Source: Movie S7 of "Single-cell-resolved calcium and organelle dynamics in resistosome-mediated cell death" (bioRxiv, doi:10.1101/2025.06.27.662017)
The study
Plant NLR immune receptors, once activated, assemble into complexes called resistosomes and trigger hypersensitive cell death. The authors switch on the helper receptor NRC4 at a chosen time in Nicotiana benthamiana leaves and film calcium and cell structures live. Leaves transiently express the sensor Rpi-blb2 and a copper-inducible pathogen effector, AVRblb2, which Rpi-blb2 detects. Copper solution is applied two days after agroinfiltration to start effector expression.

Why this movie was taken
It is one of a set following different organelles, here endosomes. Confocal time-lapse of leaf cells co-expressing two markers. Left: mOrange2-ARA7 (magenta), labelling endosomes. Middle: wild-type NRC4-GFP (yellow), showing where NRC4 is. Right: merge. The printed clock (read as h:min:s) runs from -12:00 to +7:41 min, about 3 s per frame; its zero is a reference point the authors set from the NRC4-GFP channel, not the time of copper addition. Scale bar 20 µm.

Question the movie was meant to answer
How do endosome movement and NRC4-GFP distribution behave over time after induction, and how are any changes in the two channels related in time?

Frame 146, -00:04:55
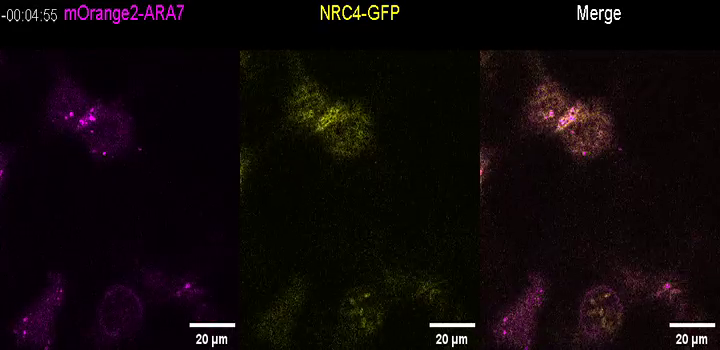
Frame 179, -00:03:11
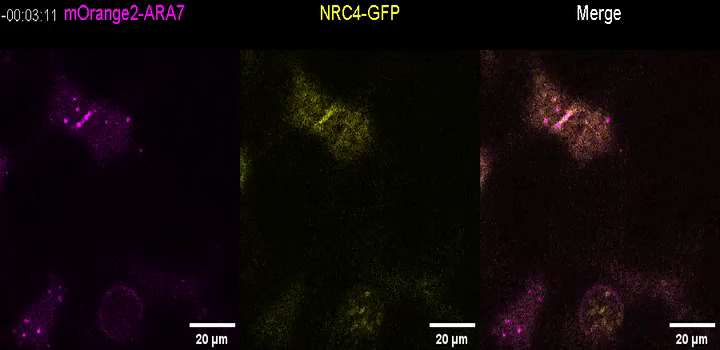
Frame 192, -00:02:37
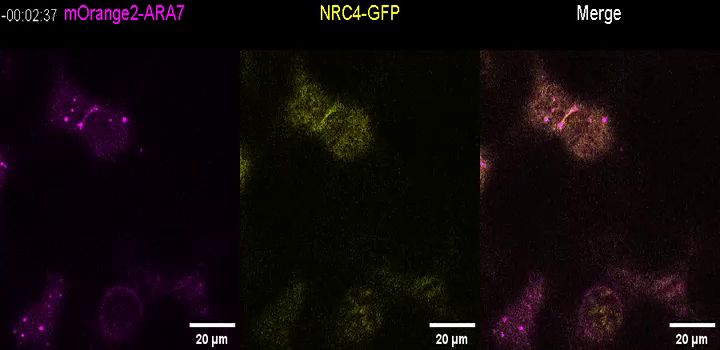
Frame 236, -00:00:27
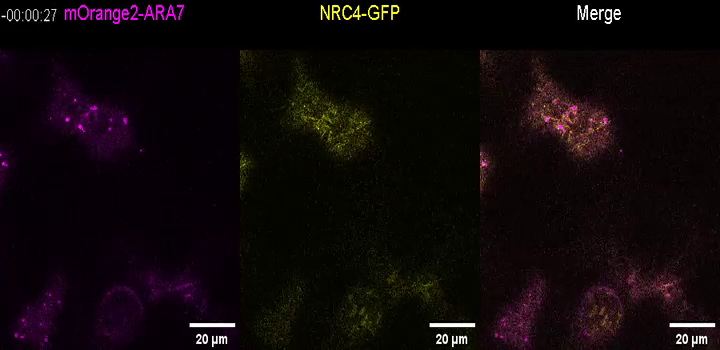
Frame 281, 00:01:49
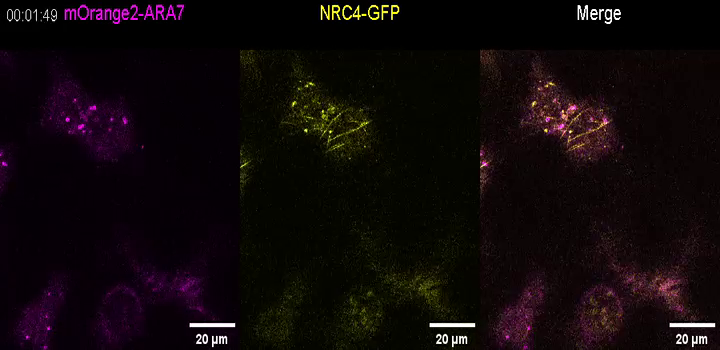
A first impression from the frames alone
Endosomes stop before any fixed NRC4 structure is visible, while NRC4 haze is still rising evenly. Seen: most ARA7 bodies are parked by -2:37, and the last clear traveller crosses the lower-right lobe at about -2:16 to -2:07. NRC4 haze rises about 15% to a peak near -1:50. Fixed streaks follow from about -1:35, and sharp filaments and spots by 0:16. Streaks therefore precede the printed zero by about a minute and a half, so aligning to zero could hide the order. Established: resistosomes are thought to admit calcium, and high calcium inhibits plant myosin XI. Inference: assemblies too small to resolve may already be active, so motility loss could be a more sensitive readout of activation than visible NRC4 clusters. It is one cell, and parking is gradual.

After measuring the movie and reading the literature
Endosomes freeze before immune-receptor clusters appear
In one dying plant cell, small transport bodies stop moving roughly one minute before the activated immune receptor forms visible threads and about two minutes before its spots, an order the authors already report and link to early calcium entry.

What was not tested comes first. This movie has no calcium sensor, and I found no motility movie with a channel-dead NRC4, so the cause of the arrest is inferred. The observation is one cell.

In it, ARA7 endosomes slow in stages from about -8 min and then stop together in three lobes at about -2:45 to -2:30. The 15-s image correlation rises from about 0.67 to 0.87; steps faster than 0.1 um/s fall from 41% to 18%, and to 4% by -1:11. The field does not drift, and lower patches without clusters keep moving, one unchanged and one somewhat slower.

Averaged NRC4 frames show faint lines from about -1:52, clear filaments by -1:34 and spots from about -0:41. Most endosomes therefore stop 40-60 s before filaments and about 2 min before most spots. The last traveller, ending near -1:55, leads the first line hardly at all. NRC4 then strengthens for three to four minutes in a still cell, so its growth is not just an effect of stillness. But streaming can hide early lines: some structures cross 25% contrast at or before the freeze. The 'evenly rising haze' fails: it follows the diffuse ARA7 signal (r 0.95 right lobe), has an earlier peak as high, and is reticulate.

Motion also stops before half-maximal NRC4 structure in 3 of 3 measured movies: three Golgi patches, one mitochondrial lobe and four actin patches. The lead is smallest for the whole mitochondrial field, 25 s. Patches may share a cell.

The source paper already reports this. It says endosomes slowed about 3 min before puncta and had stopped by then, plots velocities from this cell, and titles the movie accordingly. It shows calcium peaking before puncta and proposes that resistosomes act before puncta are detectable. That account is the likeliest, about 70%. Calcium inhibition of myosin XI has in-vitro support, but the paper favours cytoskeletal breakdown; actin alignment is lost near time 0, after motion stops, which fits a block on movement before actin is lost. That mechanism stays inference. The gradual slowing from -8 min is not explained by a brief calcium spike.

What remains is small: filaments may be visible about a minute before spots (6 filaments, 15 spots), but their half-maxima differ by only 13 s. I score the finding as already in the source paper.

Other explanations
1. Visibility limit: assemblies exist earlier but moving, noisy cytoplasm hides them. FOR: template projection rises as motion stops; some structures cross 25% contrast at or before the freeze; S9 NRC4 pattern rises with the freeze. AGAINST: fixed covariance climbs for 3-4 min at constant stillness. May erase the 40-60 s lead over filaments, unlikely the ~2 min lead over most spots. About 30%.
2. Actin arrest is the direct cause, with or without calcium. FOR: actin motion stops before NRC4 structure in 4 of 4 S11 patches. AGAINST: actin alignment is lost only near 0 (Fig. 5B), after arrest, so depolymerisation itself is too late; loss of actin motion could equally follow myosin stopping. About 35% as main step; compatible with calcium.
3. Drift, focus, bleaching. AGAINST: checks. Under 5%.
4. The haze rise is real membrane enrichment. FOR: left-lobe ratio rises 1.10 to 1.25, paper's membrane enrichment. AGAINST: covariation and earlier peak. About 25%.

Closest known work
Nearest: source preprint 10.1101/2025.06.27.662017 (no PMC id; opened): same cell, same order, same early-active-resistosome idea. Differs only in zero set by puncta and 3-min windows. Left as new: at most a small filament-before-spot interval.
PMC8873201 (opened): Arabidopsis myosin XI MYA2 ATPase falls 30% with 100 uM Ca2+ in vitro; weak support for mechanism, no immunity or live cells.
PMC3437519 (opened, passages): myosin XI review; calmodulin light chains, cites calcium-induced neck change.
PMC7154820 (abstract only): Vallisneria streaming regulated by cytoplasmic Ca2+.
PMC10410763 (abstract only): NRG1 oligomers form calcium channels at plasma membrane; no organelle timing.

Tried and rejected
Repeated frames, drift, whole-field focus: rejected. First tracking run failed on scale-bar detection, rerun in a check. Haze rise as a specific signal: not supported. +3 SD template threshold for NRC4 onset: not trusted, it responds to freezing. S8 neighbour slowing as a spreading effect: one field, no clear pause in S7 lower patches. Loss of ARA7 correlation after about +6 min coincides with dimming. Earlier draft called lower cells untransformed: wrong, they show both markers. S11 bottom-right control: already still, unusable.

